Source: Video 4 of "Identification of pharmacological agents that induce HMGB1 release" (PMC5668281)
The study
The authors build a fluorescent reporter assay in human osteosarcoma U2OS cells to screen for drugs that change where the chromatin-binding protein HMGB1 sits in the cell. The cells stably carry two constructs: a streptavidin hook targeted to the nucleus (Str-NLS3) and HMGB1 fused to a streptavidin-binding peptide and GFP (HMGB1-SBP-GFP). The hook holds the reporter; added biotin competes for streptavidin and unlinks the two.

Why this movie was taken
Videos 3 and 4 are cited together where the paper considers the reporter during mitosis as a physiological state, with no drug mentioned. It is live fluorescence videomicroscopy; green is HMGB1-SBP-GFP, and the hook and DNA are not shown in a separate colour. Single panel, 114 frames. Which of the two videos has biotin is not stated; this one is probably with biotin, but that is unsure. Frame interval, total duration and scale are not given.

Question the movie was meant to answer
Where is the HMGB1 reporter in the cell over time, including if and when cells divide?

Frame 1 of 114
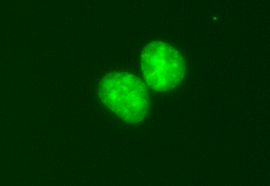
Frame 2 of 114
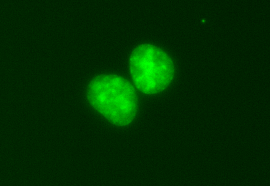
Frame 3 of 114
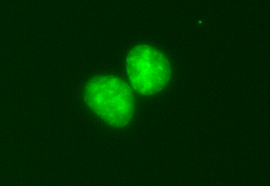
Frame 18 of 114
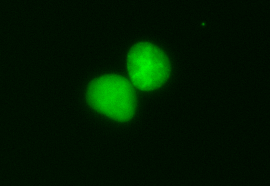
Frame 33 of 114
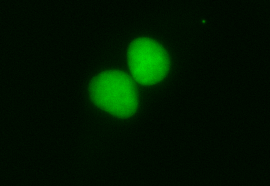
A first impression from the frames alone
Each nucleus loses its reporter patches in a near all-or-none switch: the patches may reflect HMGB1 clustered by a multivalent hook. Seen: stable patches of HMGB1-SBP-GFP vanish from the lower nucleus by about frame 16. The neighbour still has its patches at 17-18 and is even by 19-20. The edges stay sharp and the signal stays nuclear. Established: biotin competes SBP off streptavidin, and streptavidin can form tetramers. Inference: one hook tetramer could carry several HMGB1 molecules, raising their avidity for chromatin. That would make a chromatin-like pattern that collapses when the copies separate, even if the hook is not anchored. Alternatives are that the patches map the hook itself, for example NLS-rich hook in nucleoli or speckles, or that intracellular free biotin must first saturate spare hook sites and so creates a threshold. Either a threshold or a cooperative collapse could make the change abrupt and let adjacent cells differ in timing.

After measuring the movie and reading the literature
Biotin frees each nucleus's reporter at separate moments
In 4 of 4 nuclei in two movies, a fluorescent protein held in patches spreads evenly through the nucleus within about one to three frames, at slightly different times in neighbouring cells, as expected if biotin fills the streptavidin anchor cell by cell.

Two neighbouring nuclei in Video 4 start with a stable patchy HMGB1-SBP-GFP pattern. It disappears from the lower nucleus around frame 15 and the upper around frame 18. This is real. Patch contrast falls from 0.071 to 0.028 (midpoint 14.8) and 0.081 to 0.026 (midpoint 17.9), each with a 10-90% width of about 1.6 frames. Bright areas dim, dim areas brighten, total nuclear signal is conserved and outlines stay sharp, so bleaching, loss and defocus fit poorly. It is abrupt but not strictly all-or-none: both nuclei pass through a half-way frame with the old pattern weaker but in place, and a weak residue remains.

It repeats in 2 of 2 Video 2 nuclei, one frame apart, making 4 of 4 nuclei and 2 of 2 staggered pairs. Video 3 has no such fall, and its daughters stay speckled although contrast drifts down late. Video 1 is a weaker negative: its contrast falls slowly while nuclei shrink and saturate. Biotin in Videos 2 and 4 only is an inference from behaviour.

The source paper explains most of this. Its Str-NLS3 hook forms nuclear dots; the reporter sits in them without biotin and is diffuse with biotin, while hook dots persist with unchanged granularity (Fig. 1B,C). That counts against the first reader's main idea, a hook-built HMGB1 cluster on chromatin that collapses when the copies separate. One listed alternative, that patches map the hook, fits best. It remains an analogy, because the hook is not imaged here and Video 4 patches are less dot-like than Fig. 1B.

The paper's text and Figs 1-4 do not describe the abrupt fall or the stagger; its supplements were unavailable. The timing is nevertheless known for RUSH. PMC12708715 reports variable delays between cells, longer with high hook and cargo because most sites must be filled first, and names poor biotin uptake as the cause. This movie cannot test that. Biotin time and frame interval are unknown, so the plateau may simply precede biotin. The later nucleus has the higher mean but not the higher total signal in both pairs. All quarters of each nucleus fall together, which neither proves nor excludes cooperative release. In Video 2 a new mesh-like texture develops later, so even distribution is not permanent there.

I put biotin displacement from hook sites at about 92%, and uptake or hook load as the cause of the stagger at about 70%. What is left as new is small: a direct view, in four nuclei, of a known timing spread with a nuclear hook. Timed biotin, a hook channel and the methyl ester would settle the cause.

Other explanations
1. First reader's idea: a multivalent hook clusters HMGB1 on chromatin and the pattern collapses when copies separate (about 4%). FOR: streptavidin is tetrameric (established); Video 4 patches look less punctate than Fig. 1B. AGAINST: hook dots persist after biotin (Fig. 1B,C), so they do not depend on bound HMGB1; patches are large rounded bodies in Video 2. Needed and not runnable: monomeric hook, DNA channel.
2. Cooperative release inside the dots (about 5%). FOR: width 1.6 frames, under about one frame in Video 2; all quarters fall together. AGAINST: frame interval unknown, half-way states seen; rapid diffusion would also look simultaneous. Needed and not runnable: timed biotin, FRAP.
3. Threshold set by free hook sites. This is compatible with the best reading and is the published RUSH account, but is untested here because biotin time is unknown.
4. Higher reporter level delays release. The later nucleus has higher mean in 2 of 2 pairs (163 v 151; 194 v 169) but equal or lower total in 2 of 2 (231k v 233k; 423k v 457k). Undecided.
5. Focus change (under 2%) or bleaching (under 1%). AGAINST: edges steady, neighbours change at different frames, total conserved, dim areas brighten.
6. Cell-cycle change (about 2%). AGAINST: Video 4 mitoses come at frames 98 and 112, some 80-97 frames later (supplied frames); Video 3 cells divide yet daughters are speckled.

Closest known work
Nearest: PMC12708715 (opened, passages). RUSH in HeLa and other lines; not all cells respond at once to 40 uM biotin; cells with high cargo and hook wait longer because most binding sites must be filled first; poor uptake is named as the cause, and biotin methyl ester makes release uniform. Same: stagger and hook-filling threshold. Differs: ER cargo read out at the Golgi.
PMC5668281 (source, opened): same system and patch-to-diffuse change; hook dots persist; population granularity only.
PMC13232182 (opened, passages; preprint): engineered cytosolic streptavidin condensates release SBP cargo with half-times of 1.1-3.6 min after biotin. Differs: deliberate condensates, cytosolic.
PMC6787181 (opened, passages): reversible RUSH tethering of LC3/p62; no release-timing result seen.
PMC6175952, PMC10297138, PMC6542540 (abstract only): other RUSH or SBP release systems.
Left as new: only that the stagger and quick fall can be watched directly in a nuclear hook (4 nuclei). The earlier study cited there as reference 14 was not identified.

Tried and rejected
Focus, bleaching, saturation and splice were checked for Video 4 and rejected. A reporter-amount threshold gave opposite answers for mean and total in 2 of 2 pairs. Registration failed for Video 2 frames 1-2 (shift beyond search range), so registration-free contrast was used. Sigmoid widths in Video 2 are not usable: the fits had unbounded errors because the fall takes about one frame. A spatial wave within a nucleus was looked for by quarters and not seen at this frame rate. Whole-movie contrast was run on Videos 1 and 3: saturation makes Video 1 after about frame 20 and Video 3 frames 57-72 unreliable. A search for the earlier HeLa study behind reference 14 did not find it.

